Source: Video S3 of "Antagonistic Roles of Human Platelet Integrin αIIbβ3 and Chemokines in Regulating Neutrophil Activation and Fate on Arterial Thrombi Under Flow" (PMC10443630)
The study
The authors perfuse human whole blood over collagen microspots in a flow chamber at arterial shear rate, so that platelet thrombi form, and use microscopy to study how leukocytes, mostly neutrophils, interact with the platelets.

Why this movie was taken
It follows leukocytes and surface markers of platelet activation together. Type III thrombi were formed under coagulant conditions (with tissue factor) at 1000 s⁻¹ for 4 min, then post-perfused with three labels: FITC anti-CD62P (P-selectin, on activated platelets), AF647 annexin A5 (exposed phosphatidylserine) and AF568 anti-CD15 (leukocytes). The display colours are not stated; probably green is CD62P, red annexin A5 and yellow CD15. The caption mentions no inhibitor, but the text cites this video while discussing tirofiban (a blocker of platelet integrin αIIbβ3), so the treatment is not certain. Single panel, 213 x 213 µm, imaged for 10 min in 99 frames (about 6 s apart if evenly spaced); no printed clock.

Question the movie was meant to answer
Where are the leukocytes relative to platelets carrying each marker, and does this change over time?

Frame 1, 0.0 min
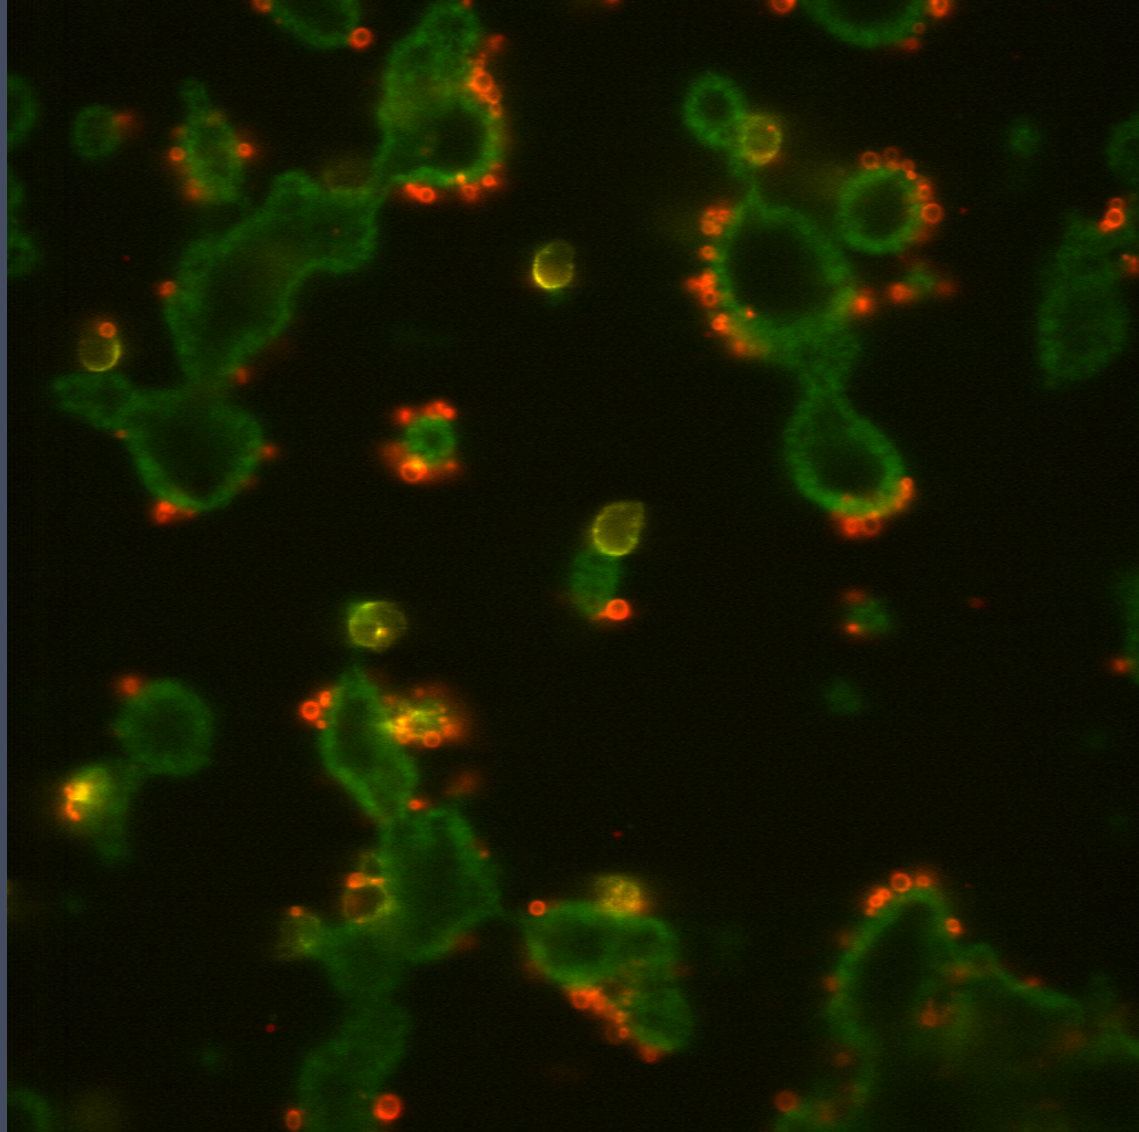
The platelets here have captured collagen spots under arterial shear and grown into thrombi, driven by collagen receptors and by thrombin generated through tissue factor. From other work, such platelets diverge: aggregated ones secrete their α-granules and display P-selectin, while others sustain high calcium, swell into balloons and expose phosphatidylserine, which supports coagulation. Leukocytes usually attach when PSGL-1 binds P-selectin, then hold on through the integrin Mac-1. The experiment asks which platelet population they stay with.

Taking the probable label assignment, the thrombi are already mature and divided. P-selectin outlines each aggregate, though the unlabelled cores may only reflect poor antibody penetration. Annexin A5 marks round platelets, mostly 2–5 µm wide, clustered along thrombus edges, so the procoagulant platelets are segregated at the periphery rather than mixed through the mass.

About ten CD15-positive leukocytes, probably neutrophils, sit mainly against P-selectin-bearing margins. One, with a pointed outline, rests on a small aggregate whose ballooned platelet lies at the opposite end. Others touch or carry annexin-positive platelets, and one is heavily decorated with them. One leukocyte stands nearly alone, with only faint P-selectin beside it. Contact therefore occurs with both populations, but one frame cannot distinguish firm adhesion from crawling, nor reveal whether tirofiban was present.

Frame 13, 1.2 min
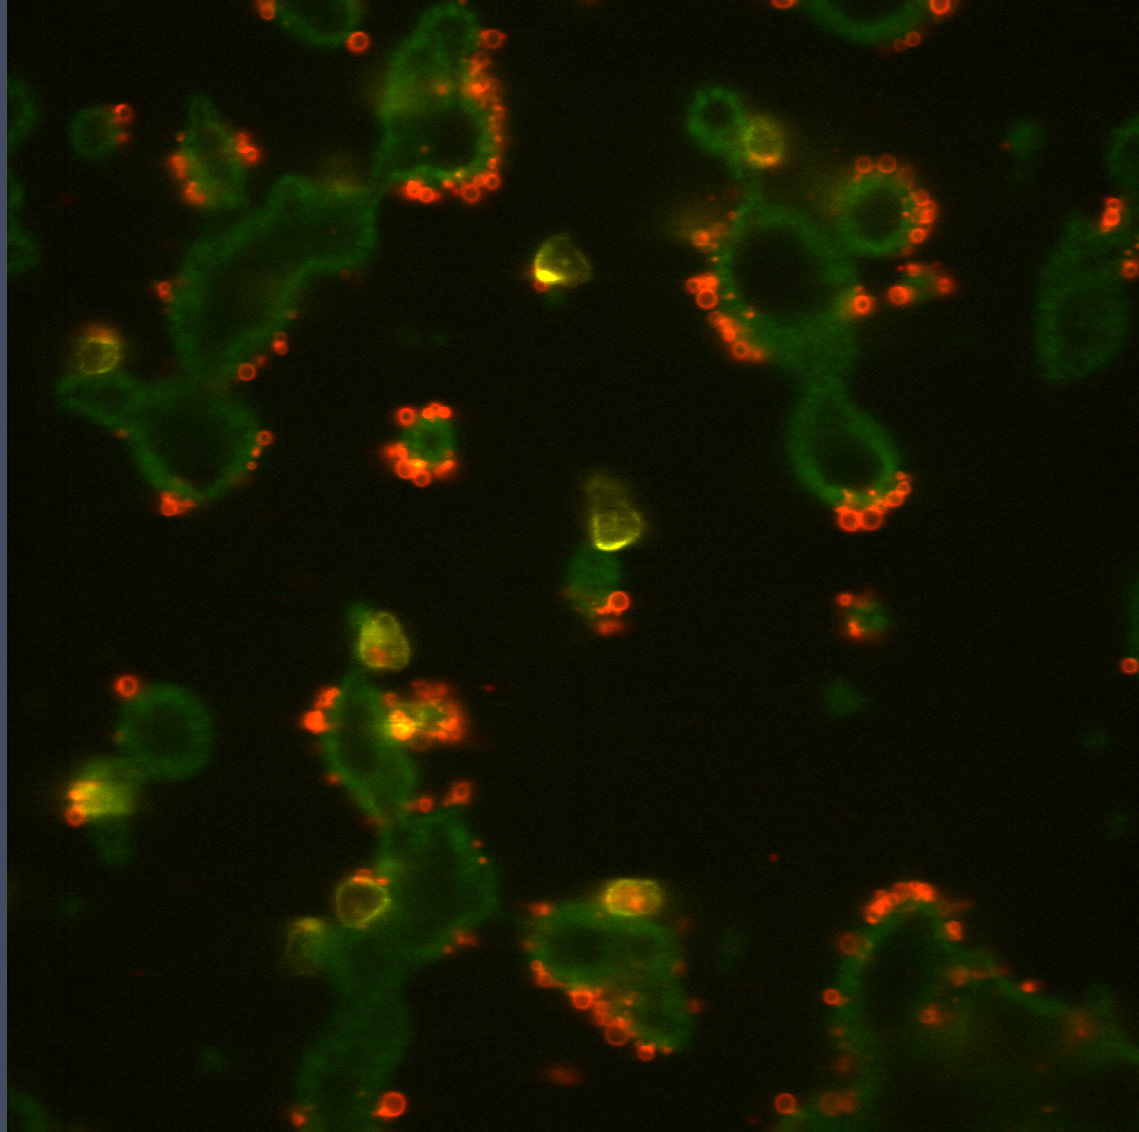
The leukocytes are alive and motile, anchored to platelets while they change shape and crawl locally: all of them stay attached, and none moves to another thrombus. One slides about 3–4 µm toward the tip of its neighbouring thrombus, uncovering a small P-selectin-positive patch it had been covering. That is slow, integrin-type crawling rather than selectin rolling.

Two cells polarize. On the small aggregate, the leukocyte loses its point, rounds up, then pushes a dim protrusion away from the platelets while CD15 brightens at the contact. The isolated cell likewise gathers CD15 on one side and spreads a protrusion opposite. CD15 decorates adhesion glycoproteins, so this probably marks a uropod-like rear, although antibody-driven capping could contribute.

The thrombi compact meanwhile: free tips of the larger ones draw in by about 1.1–1.6 µm while isolated aggregates barely move. Platelet contraction, of the kind that retracts clots through αIIbβ3 (PMC6972956), probably does this. P-selectin keeps its pattern but dims by about a quarter, more likely bleaching or a focus shift than lost activation. Annexin A5 now picks out more small spots along thrombus margins, suggesting continued phosphatidylserine exposure or labelling, but the rings are also sharper, so focus may explain part of it.

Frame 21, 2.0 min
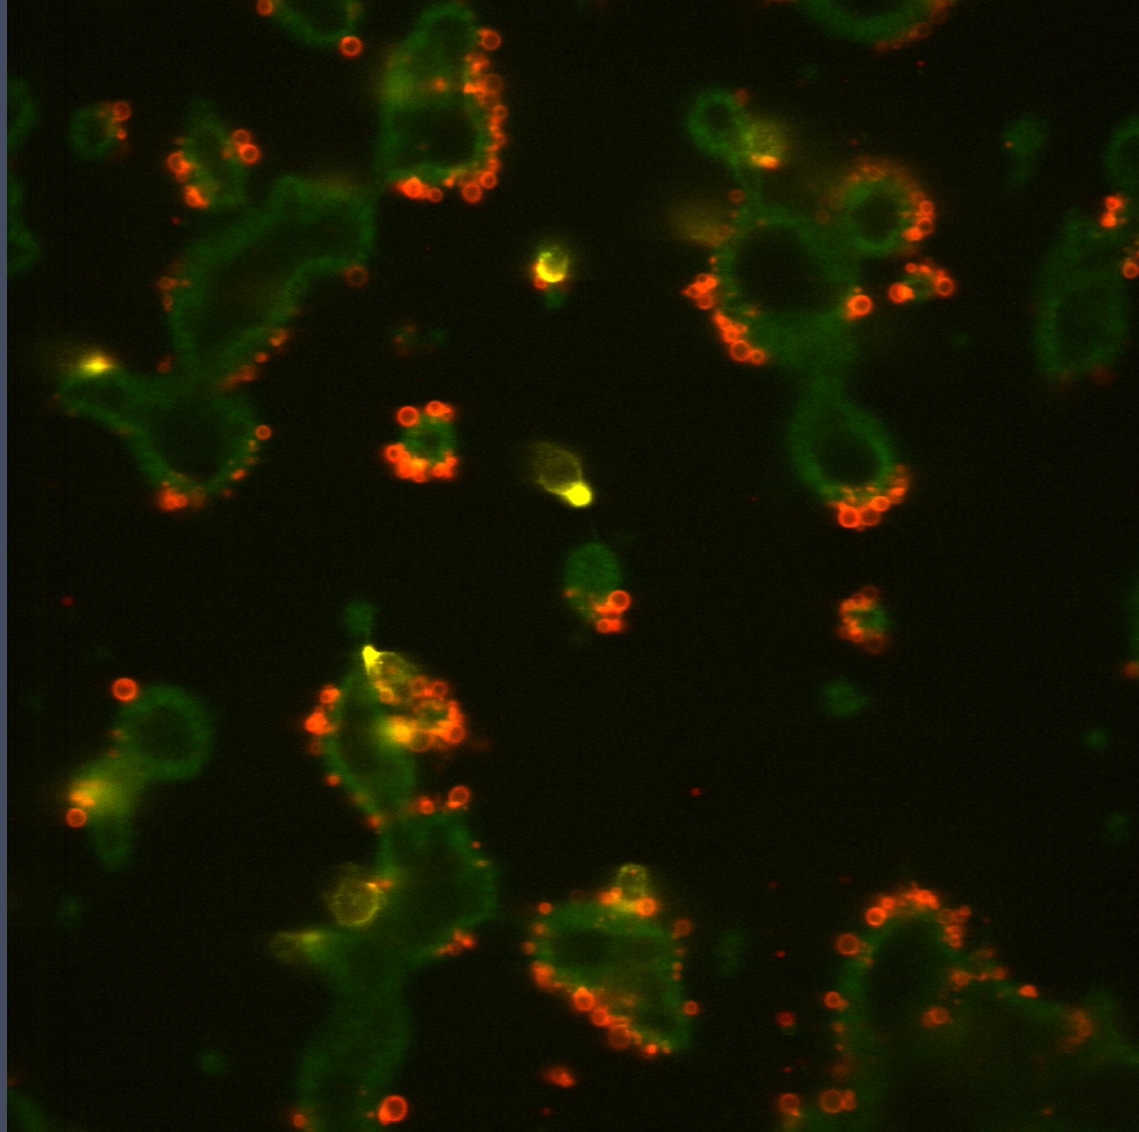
Two leukocytes have switched from local shape change to directed crawling. The one on the small aggregate extends its dim front away from the platelets while CD15 condenses into a compact cap at the opposite end. The whole cell then travels about 11–12 µm in some 50 s, leaving a gap of several micrometres onto surface with no visible platelet label. The cap trails throughout, which strengthens the uropod reading. The detachment is incomplete: a faint P-selectin-positive filament, about 4 µm long, now rises from the aggregate toward the cap. The broad contact was therefore releasable, probably through integrin turnover and contraction of the rear, while a thin thread, probably drawn-out platelet membrane, still reaches toward the cell.

The second, on the narrow thrombus below, caps CD15 behind it and crawls 6–7 µm the opposite way, its front reaching the annexin A5-positive cluster around the decorated leukocyte. Opposing directions argue against passive drag by flow. Whether phosphatidylserine-exposing platelets or the neighbouring leukocyte attracts it is unknown.

The isolated cell instead retracts its protrusion and rounds up. Thrombus tips draw in by another 0.5–1 µm; small annexin A5 changes are hard to separate from focus.

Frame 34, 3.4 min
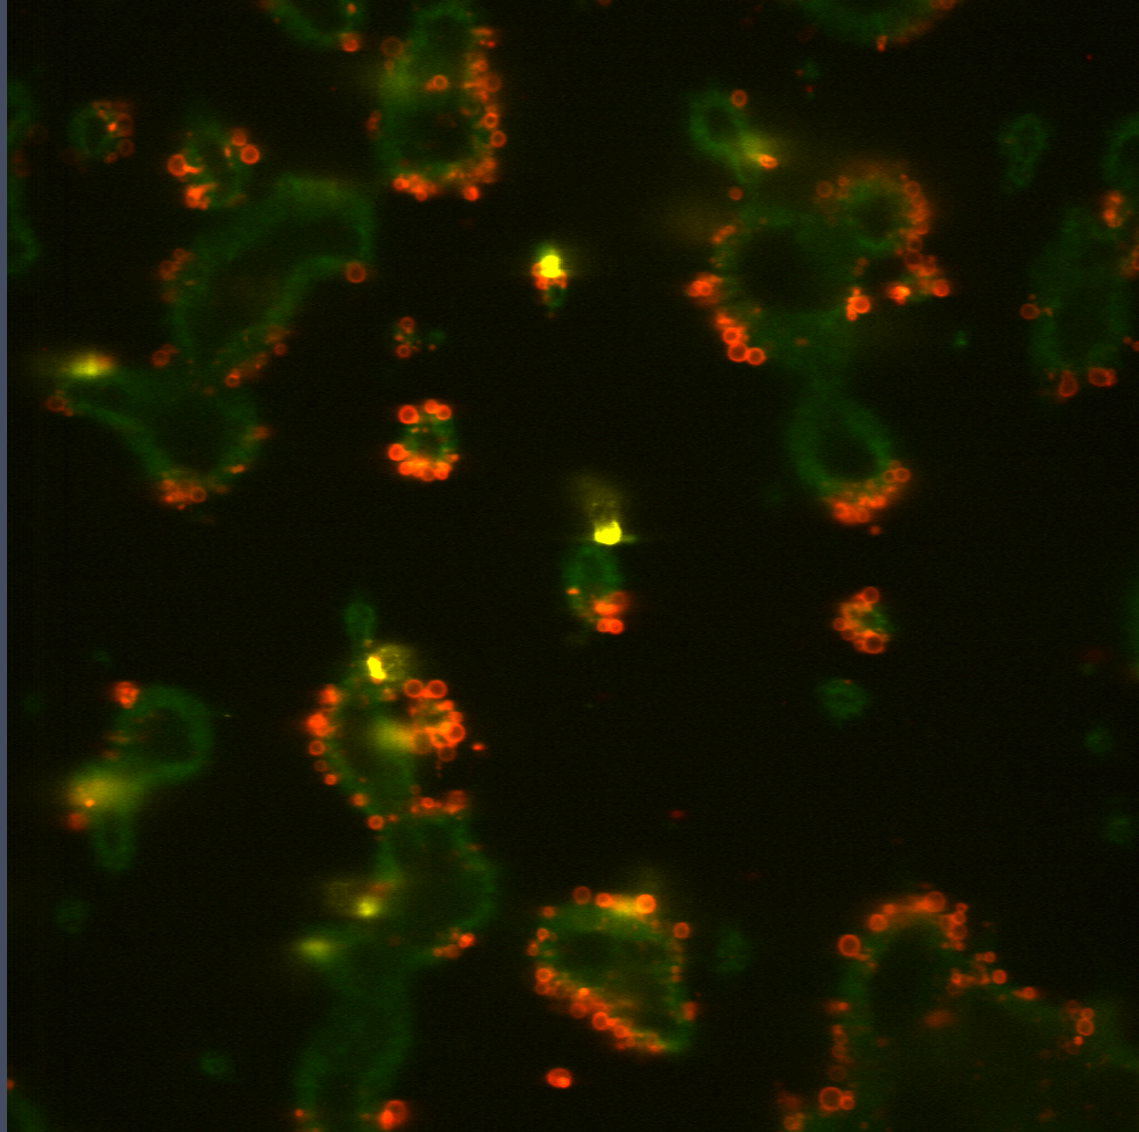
The leukocytes return to a platelet-anchored state, and the one excursion off a thrombus is undone. The cell that left the small aggregate pauses, then moves back about 9 µm with its CD15 cap leading, mostly between 2.4 and 3.0 min, and stops against the P-selectin-bearing edge. Cap-first movement is not ordinary front-led crawling. The P-selectin-labelled filament stays in the gap during the pause and is lost from view as the gap closes, so its rear was probably still tethered and was drawn back, although flow acting on a loosened front could also push it.

The leukocyte on the narrow thrombus advances its cap another 2–3 µm, then holds still while its front withdraws from the annexin A5 cluster, re-extends and shrinks again: it probes without settling there. CD15 also condenses in the isolated cell, beside annexin-positive platelets, and in one on the thrombus margin below. Blurred cell bodies suggest a lower focal plane, which exaggerates retraction.

The thrombi keep compacting, their free tips moving in by about 0.7–1.3 µm, and the P-selectin label dims further without changing its pattern. Distinct annexin A5 rings appear on the far-right thrombus, consistent with later phosphatidylserine exposure, though focus may contribute.

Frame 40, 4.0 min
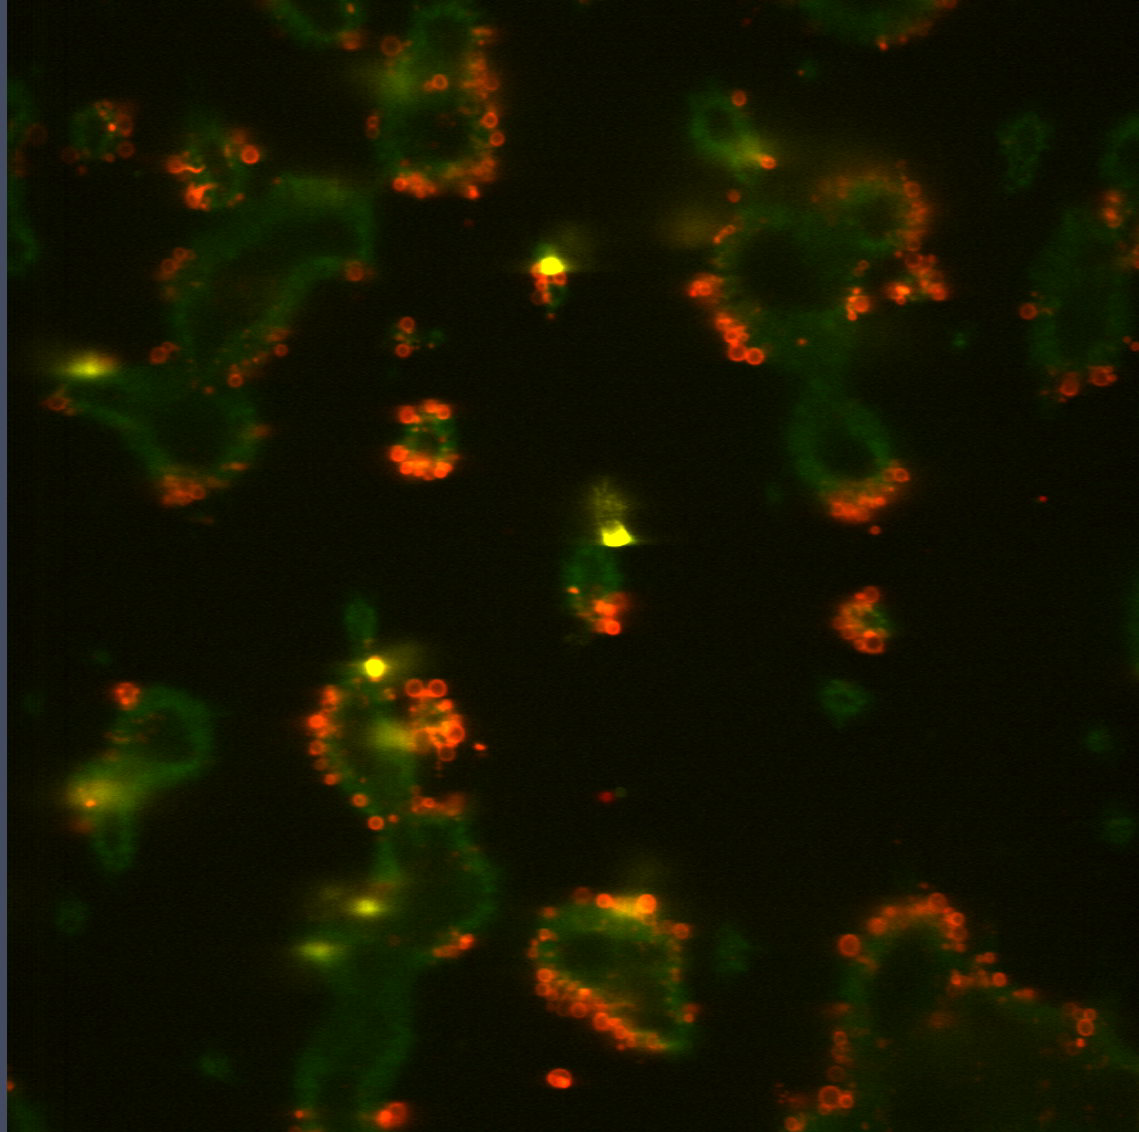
The leukocytes now hold on by their rears while their fronts keep working. On the small aggregate, the CD15 cap shifts less than 2 µm along the P-selectin-bearing edge while the dim front lengthens, shortens and swings from side to side. Probably actin-driven protrusions find no lasting grip beyond the platelets while the uropod stays anchored.

On the narrow thrombus, the front fades over about 20 s and the CD15 cap condenses from an elongated patch into a round one, without advancing. Retraction and further capping fit, but the faint residual halo suggests the body also lies above focus.

What looks like a single annexin A5-positive particle between the thrombi moves only about 5 µm in some 20 s. Free particles under arterial flow would be swept away, so flow is probably stopped or very slow, which weakens my flow-push alternative for the earlier return.

P-selectin and annexin A5 patterns hold steady: no leukocyte changes its platelet partner.

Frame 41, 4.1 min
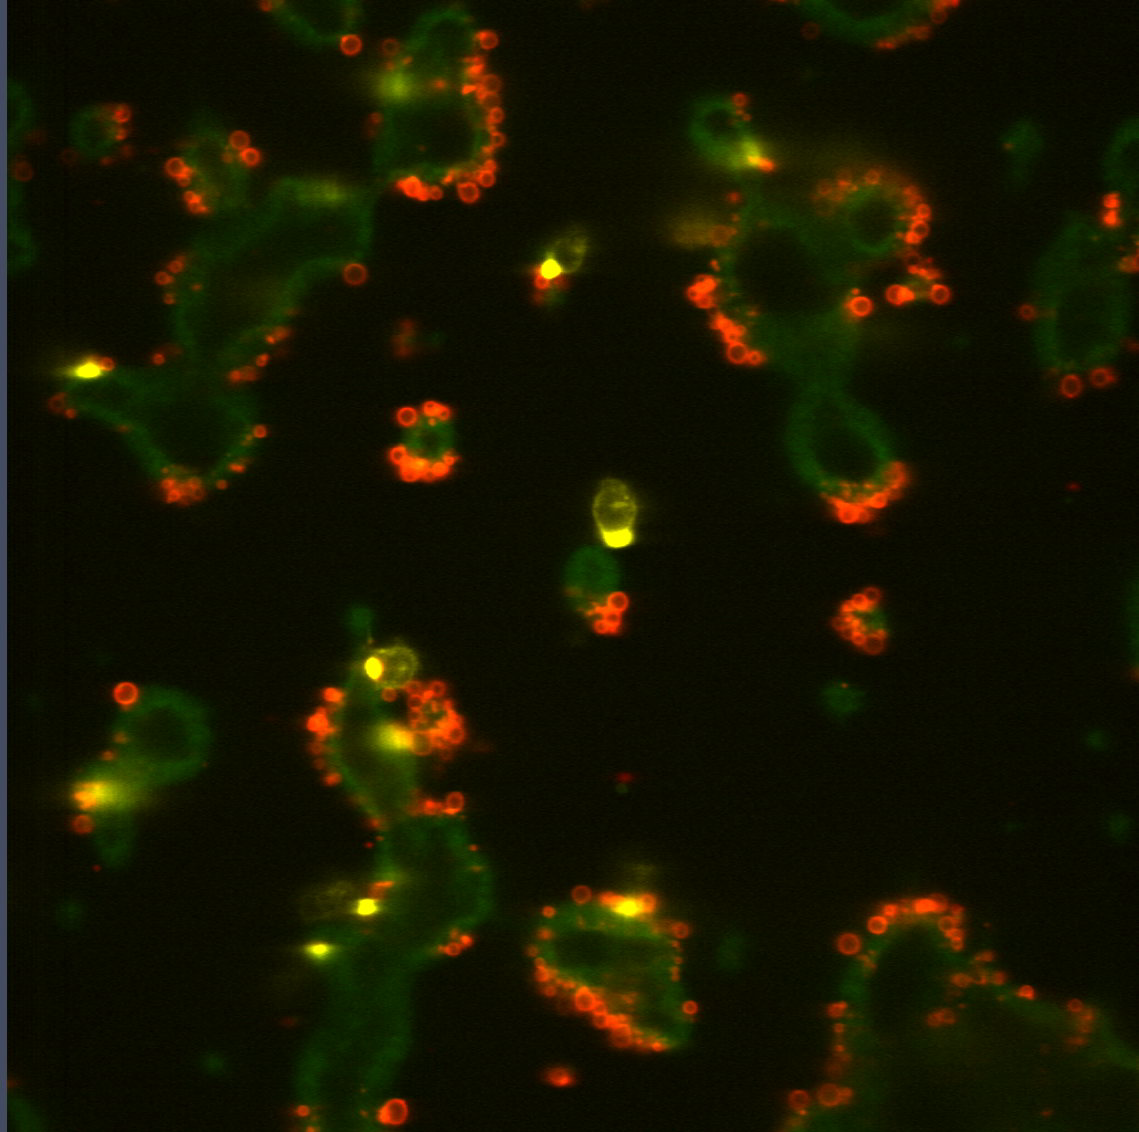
The leukocytes hold the same platelet contacts, but their cell bodies now come into focus, showing that they are intact and polarized. Platelet outlines sharpen or blur across the whole field within about 6 s, so a focal change explains most of the difference rather than sudden cell spreading.

On the small aggregate, the leukocyte is a smooth oval about 12 µm long, its dense CD15 cap facing the P-selectin-bearing platelets and its weakly labelled body extending away. The isolated cell has the same layout, with its cap beside annexin A5-positive platelets. The leukocyte on the narrow thrombus has a rounded body, roughly 8 µm wide, beside its cap and close to the annexin A5 cluster, so the fading I read as front retraction at 4.0 min was largely loss of focus.

CD15 is therefore concentrated at one pole of a continuous membrane, consistent with a uropod-like anchor. No caps move appreciably, and apparent changes in P-selectin or annexin A5 cannot be separated from focus.

